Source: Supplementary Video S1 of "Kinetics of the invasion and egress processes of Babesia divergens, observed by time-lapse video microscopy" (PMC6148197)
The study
The authors film live Babesia divergens, a single-celled parasite that multiplies inside red blood cells, in asynchronous cultures (Bd Rouen 1986 strain) grown in human A+ erythrocytes, to follow how the parasites enter and leave these cells.

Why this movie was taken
It is part of the basic description of the parasite form called the free merozoite, the stage found outside red cells. No drug or genetic change is applied. Red is PKH26, a lipid dye labelling the erythrocyte plasma membrane; green is MitoTracker Green, labelling parasite mitochondria; grey is bright field. The frames appear as one overlaid panel. Cells are in suspension at 37 °C and 5% CO2, imaged on a confocal microscope with a 63x oil objective, one frame per 1 s; the printed clock runs from 0 to 65 s. No scale bar is visible in the frames supplied; human red cells are roughly 8 µm across.

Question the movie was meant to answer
How do the parasites move, and how do they and the red cells affect each other over the time filmed?

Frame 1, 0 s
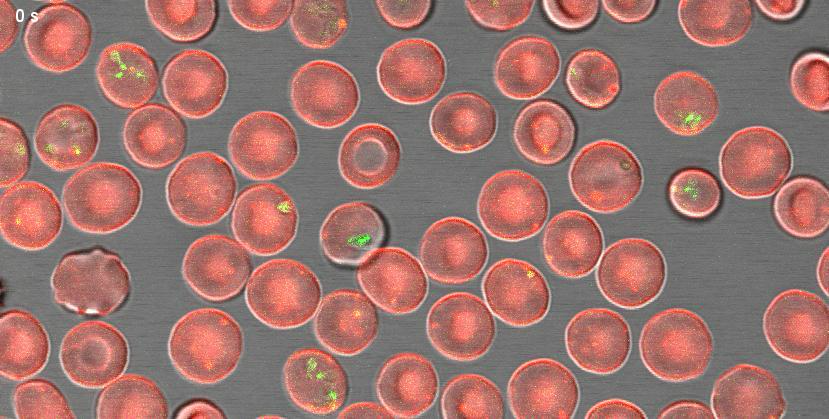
Babesia divergens lives by repeatedly entering and leaving red cells. From other work, a free merozoite attaches to an erythrocyte, secretes adhesins from its apical organelles, and pulls itself in with an actin-myosin motor. It then sheds the surrounding vacuole, feeds in the host cytoplasm, and divides by budding into pairs, tetrads or larger groups before its daughters break out. Mature human red cells have no nucleus or mitochondria, so MitoTracker marks the parasites, while PKH26 outlines the host membrane over its flexible spectrin skeleton. The movie asks how a merozoite moves outside cells, and whether contact deforms the red cells it meets.

At the start, most erythrocytes are smooth discs without a clear parasite signal. A minority are infected, and the parasites differ as expected in an asynchronous culture: some hosts hold one compact mitochondrial cluster, others several separate patches, probably multiple parasites or dividing ones. One small, rounded infected cell and another with weak PKH26 signal may have altered membranes, though tilt or focal height could also explain them. A scalloped cell with no clear parasite signal has probably crenated, which need not involve infection. I cannot identify a free merozoite with confidence between the cells, and no invasion or egress is evident yet.

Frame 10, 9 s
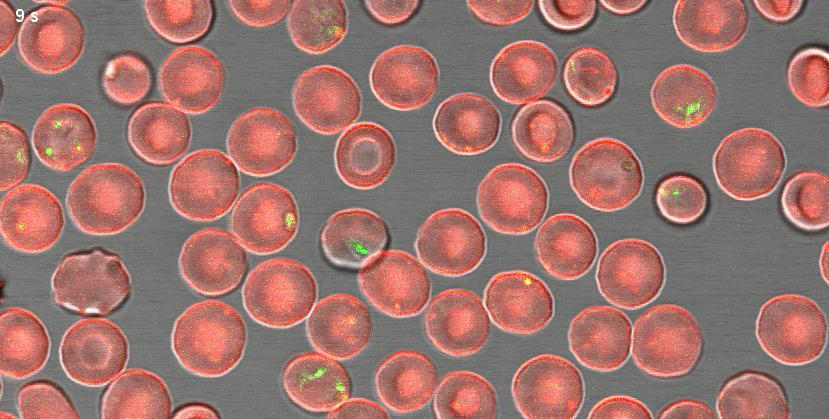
An infected erythrocyte beside an uninfected neighbour abruptly changes from a broad disc to a small, nearly spherical cell. It stays broad until 6 s, with its parasite mitochondria in several patches, and by 8 s it is round and has narrowed from about 8 to 6 µm. That is too fast for parasite growth and suggests a sudden loss of host shape control, through altered membrane or spectrin support, water entry, or both. Its narrower outline need not mean lost volume, because a sphere packs a disc's contents into a smaller width. In other work on *B. divergens*, hosts round up for a few seconds before the parasites escape, probably because the membrane has become permeable [PMC12872469], so this is probably a pre-egress step, but no merozoite is seen outside.

The strong bright-field rim of the rounded cell is already fading at 9 s, as if haemoglobin has begun to leak, though focus may contribute. Little MitoTracker signal remains and a bright spot sits at the edge, so the parasites have probably moved to the margin, out of the focal plane. The small round infected cell noted earlier may be near the same state, but it keeps its rim. Mitochondrial patches also shift within other hosts, suggesting parasite movement, while the uninfected cells mainly drift.

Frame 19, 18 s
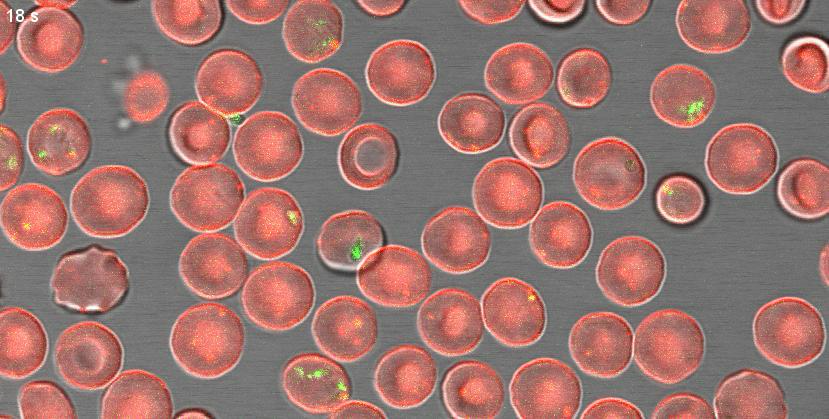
The rounded infected erythrocyte releases its parasites, confirming that its sudden rounding preceded egress. At 10 s, one second after its rim began to fade, three merozoites are visible outside, clustered along one side near the earlier bright spot, which was probably the parasites or their exit site. By 12 s they have spread around the host, and two show MitoTracker in focus. The emptied host remains as a small, PKH26-positive body instead of fragmenting, so the opening was probably local. Its bright-field rim is nearly gone by 11 s, consistent with haemoglobin loss, though it also goes out of focus.

One merozoite lingers beside the old host until about 15 s, slender at one end. It reaches a neighbouring erythrocyte at 16 s, and what is probably the same parasite is wedged between three red cells by 18 s. Covering about 11 µm in two seconds, after almost no movement at 13–15 s, suggests active motility, probably actin-myosin gliding. Two of these red cells shift and one appears tilted, suggesting the parasite pushes between them. I see no invasion yet. The other small round infected cell remains intact, so rounding need not lead to immediate egress.

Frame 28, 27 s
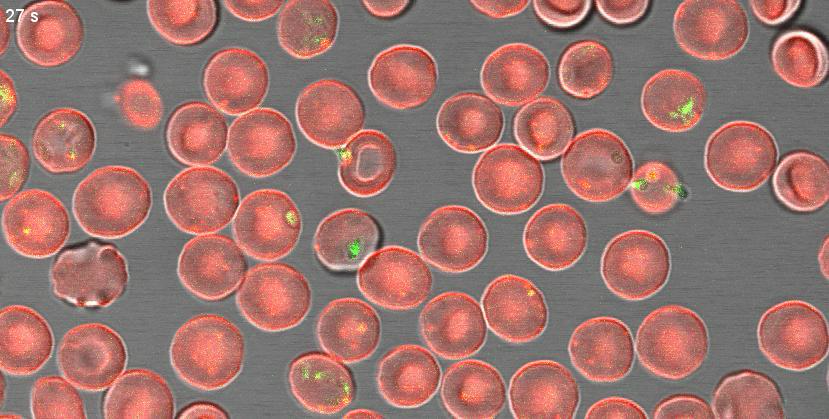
The second rounded infected erythrocyte now releases its parasites, so rounding preceded egress here too, but lasted at least 26 s, against only seconds in the first host. Its strong bright-field rim persists to 24 s and fades by 26 s, while the parasite mitochondria lie in a bright band. By 27 s MitoTracker-positive merozoites sit at opposite sides of the PKH26-positive body. The rim fading first suggests the membrane became leaky and haemoglobin escaped just before or during exit, though a focus shift could contribute.

The travelling merozoite skirts a red cell, leaves it by 22 s, crosses the gap more slowly, then reaches the cup-shaped erythrocyte beyond at 26–27 s. Faster movement along cells than across the gap fits gliding that needs adhesive traction, though flow may contribute. On contact, that erythrocyte's round central hollow becomes elongated within about a second, so the parasite probably pulls on or indents its flexible membrane. This looks like attachment; entry is not yet visible.

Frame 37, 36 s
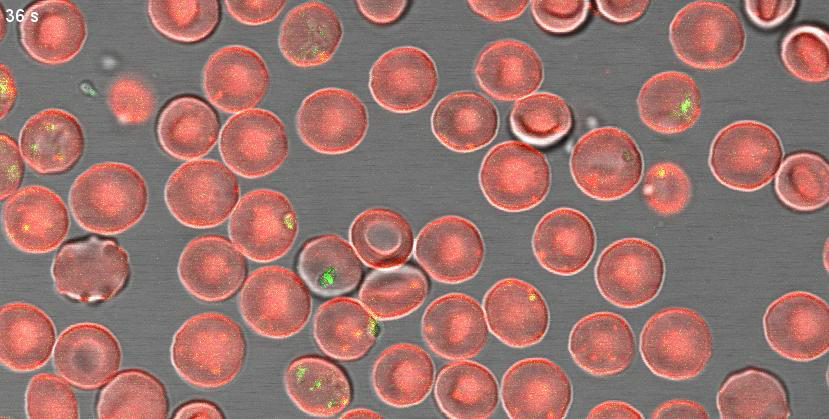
The travelling merozoite works through three erythrocytes in turn without entering any of them. It indents the cup-shaped cell deeply at 28 s, folds it by 30 s as it crosses to the far side, and shifts it almost a cell diameter. By 32 s the parasite has moved to the next cell and the first has regained its round hollow, as expected of an elastic spectrin skeleton. The second cell stays creased for about three seconds, and a parasite, probably the same one, is at a third by 36 s. So the attachment suggested earlier was transient, perhaps because invasion-competent contact never formed.

The second ruptured host sends one merozoite across open medium at roughly 2 µm/s while neighbouring red cells barely move, so bulk flow is unlikely; it may glide on the glass. One MitoTracker spot stays fixed on the host while another moves around it, so at least one parasite is probably trapped inside or moving over its surface.

A third small cell rounds abruptly at 30 s, loses its rim by 32 s and blurs out of focus by 34 s. A small body appears on its neighbour's margin at 32 s and that neighbour tips by 34 s: probably another egress, with a merozoite already disturbing the next cell.

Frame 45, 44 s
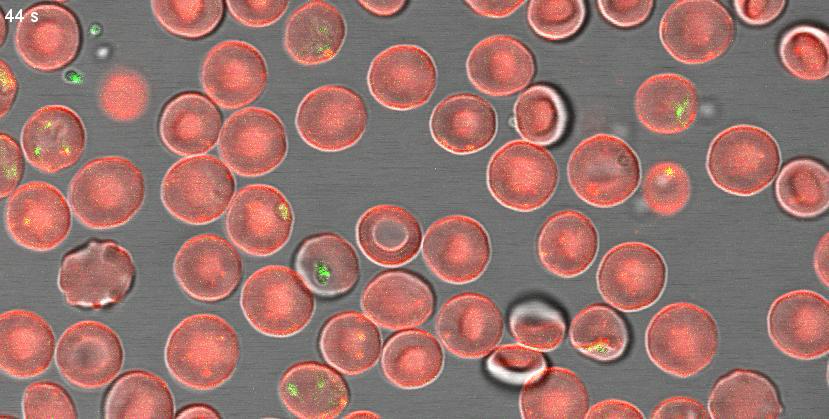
The travelling merozoite keeps gliding without committing to a host, covering roughly 25–30 µm in 8 s. It squeezes between touching erythrocytes at 39 s, emerges at 40 s and passes between an infected and an uninfected cell at 41 s. By 43 s both stand on edge, probably because its adhesive traction dragged or levered their margins. The elongated cell it left earlier flattens again, so the deformation is elastic. At 44 s the MitoTracker signal lies within the outline of the next erythrocyte, which is smaller and creased. This could be early entry, but the parasite may be above or below the membrane.

Elsewhere, the neighbour of the third, faded host, already tipped before 36 s, stands more steeply on edge from 38 s. Small bodies lie around it and one beside its margin shows faint MitoTracker at 42–43 s, so another merozoite probably disturbs it. Merozoites beside the first emptied host separate. On the second, the fixed MitoTracker spot persists, while the moving one is clear at 39–41 s and then seen only as a bright out-of-focus body, so it has probably changed height rather than left.

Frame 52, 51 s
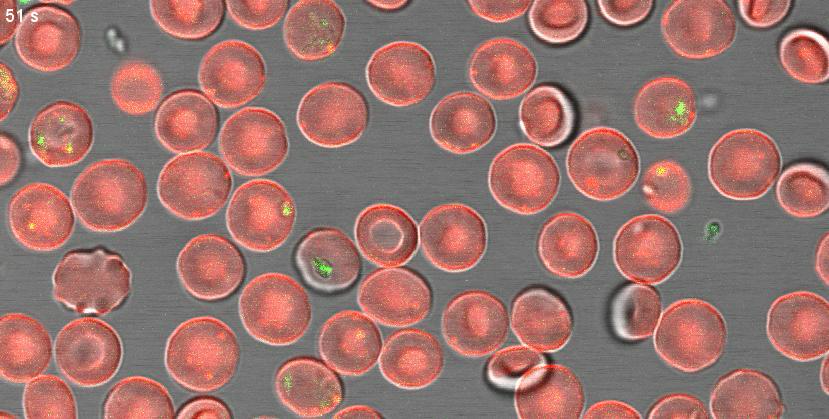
The travelling merozoite abandons the creased erythrocyte, so the MitoTracker signal inside its outline at 44 s was not entry but a parasite crossing over or under it. At 45 s the merozoite folds that membrane sharply; by 46 s it reaches the margin, and by 48 s it is free, leaving the cell on edge and the adjoining erythrocyte displaced a few micrometres. The parasite probably grips and drags the flexible surface with its gliding motor, without the stable apical attachment that invasion needs.

It then covers roughly 7 µm of open medium in 3 s, speeding up, while nearby red cells barely move. Contact with red cells is therefore not required for fast travel, though glass traction remains possible. A merozoite from an emptied host also leaves at about 2 µm/s. One cell tipped earlier flattens again.

Near the small rounded host, an unlabelled body, probably another merozoite, reaches the displaced erythrocyte at 49 s and overlaps it by 51 s; entry is unproven.

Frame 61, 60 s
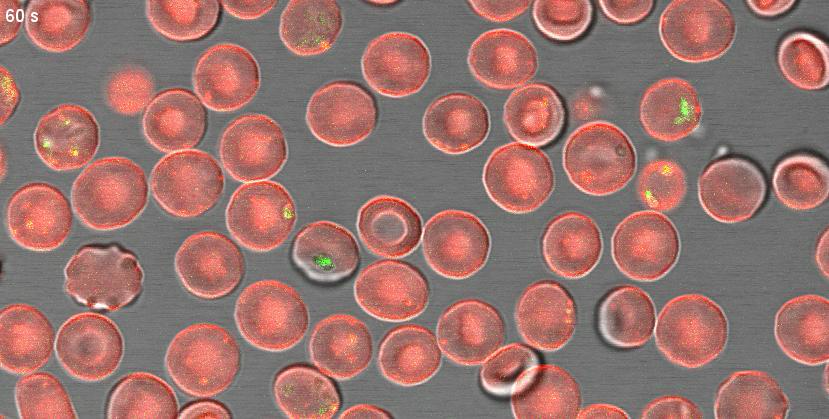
The travelling merozoite now stays with one erythrocyte longer than with the others, though it has not visibly entered. It reaches the margin at 52 s, slides along it at 53 s, and by 54 s the cell is folded sharply and tipped on edge, with the parasite still at the rim where it made contact. From 56 to 60 s the parasite creeps only slightly along the rim while the cell relaxes to an almost round outline. In *B. divergens*, strong deformation for several seconds precedes entry, which itself deforms the cell little [PMC12872469], so this may be firmer attachment, or the motor may simply have paused. Its MitoTracker signal fades, probably because it sits out of focus.

The body overlapping the displaced erythrocyte at 51 s is no longer there by 54 s, when one lies outside, arguing against entry. At the second ruptured host, bodies shift around its edge and a second MitoTracker patch reappears by 59–60 s; a merozoite is probably circling it or still moving inside. A body at the margin of the third host's neighbour at 53 s gives way to a blurred bright patch within that cell's outline by 58–60 s, so a merozoite may lie over, under or inside it. That tipped neighbour flattens again, showing elastic recovery, and a faint PKH26 haze returns where the third host faded, so its membrane was probably out of focus rather than destroyed.

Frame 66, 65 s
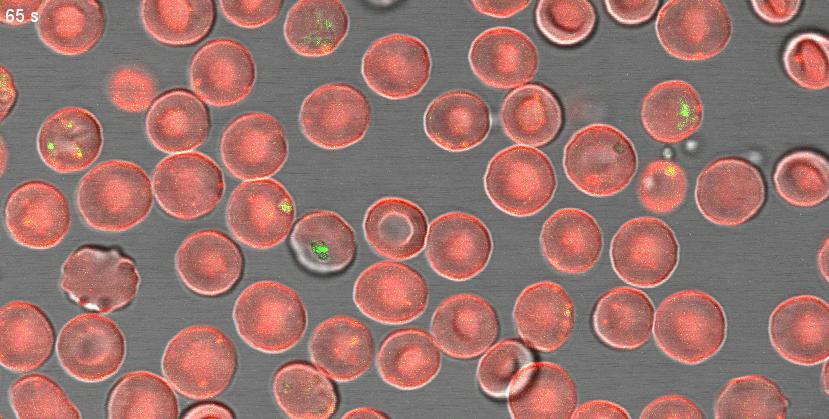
The merozoite that seemed firmly attached lets go of its erythrocyte instead of invading, so the pause suggested at 60 s did not become productive attachment. It sits on the rim at 61 s, and by 62 s it stands just off the margin with MitoTracker back in focus. What is probably the same parasite is a dim body beside that rim at 65 s, while the host keeps a round, undented outline.

At the second ruptured host, the moving MitoTracker patch vanishes between 60 and 61 s while the fixed one remains; bright bodies shift along its edge and two more stand outside, probably merozoites circling or leaving. A body beside the faded third host slides onto the next erythrocyte's margin by about 63 s, then is lost from focus. The bright patch within the outline of the third host's neighbour is gone by 62 s, when a body sits on that cell's margin and then lodges against the next cell; probably the same parasite crossed over or under without entering.

Tipped erythrocytes flatten again, so contact leaves their spectrin skeletons elastic. The film ends with egress and gliding evident, but no confirmed entry.

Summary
*Babesia divergens* multiplies inside red cells, and its merozoites must break out and find new hosts. One infected erythrocyte rounds from a disc to a near-sphere by 8 s and releases at least three parasites at 10 s. A second is already round at 0 s, loses its bright-field rim at 24–26 s and has merozoites outside by 27 s. A third rounds at 30 s, loses its rim by 32 s and leaves bodies beside it, probably also by egress. In each, the rim starts to fade within a few seconds before parasites appear outside, which fits haemoglobin loss, although focus contributes. The first two leave compact PKH26-positive bodies, so their membranes do not visibly fragment.

What is probably one merozoite from the first host then travels from cell to cell until about 62–65 s, likely by actin-myosin gliding. It indents, folds, tips and displaces erythrocytes, most of which recover their shape within seconds, as an elastic spectrin skeleton should, though tipped cells take longer to settle. Contacts that looked like attachment or entry at 27, 44 and 60 s all ended with the parasite moving on. No invasion is confirmed, and most uninfected cells away from merozoites only drift.

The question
The movie answers partly. Free merozoites move by themselves, in bursts and pauses: nearly still at 13–15 s, about 5 µm/s along red cells at 16–18 s, about 3–4 µm/s between and along them at 36–44 s, and roughly 2 µm/s on average across open medium (27–35 and 44–51 s) while neighbouring cells barely move. Parasites affect hosts by rounding and rupture (8–10, 24–27, 30–32 s), and affect other red cells by reversible folding, tipping and displacement (27–36, 43–48, 52–60 s). Red cells probably offer traction and obstacles, but fast travel in the open shows contact with them is not required. The movie does not show invasion, identify the motor, or establish whether parasites glide on glass. Focus loss makes tracking uncertain.

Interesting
First, rounding preceded release or rim loss by about 2 s in two hosts but by at least 26 s in another. Induced *B. divergens* egress shows about 2.6 s of rounding, attributed to permeabilisation [PMC12872469]. The slow host kept its rim until 24 s, so it was probably round for another reason, or only primed, before a separate step made it leak. Confidence is moderate, from three cells. Film many hosts with calcium, volume and permeability reporters, and add kinase or protease inhibitors.

Second, the second ruptured host keeps one fixed MitoTracker spot to 65 s while another shifts around it. Some parasites may be immature or trapped inside, or one may glide over the emptied membrane. Confidence is moderate that a parasite remains associated and low about which side of the membrane it is on. Fast z-stacks with a membrane-permeability marker would tell.

Third, one merozoite strongly deformed several erythrocytes without entering. Deformation may reflect gliding traction alone, with invasion needing a later apical or receptor-dependent step. In other work, parasites depleted of the protease ASP3 likewise deform and visit several cells yet rarely invade [PMC12872469]; this unmodified parasite could simply be unfit or still searching. Confidence is high for deformation without visible entry and low for its cause. Compare successful and failed contacts using apical-secretion markers and erythrocytes with altered receptors or stiffness.

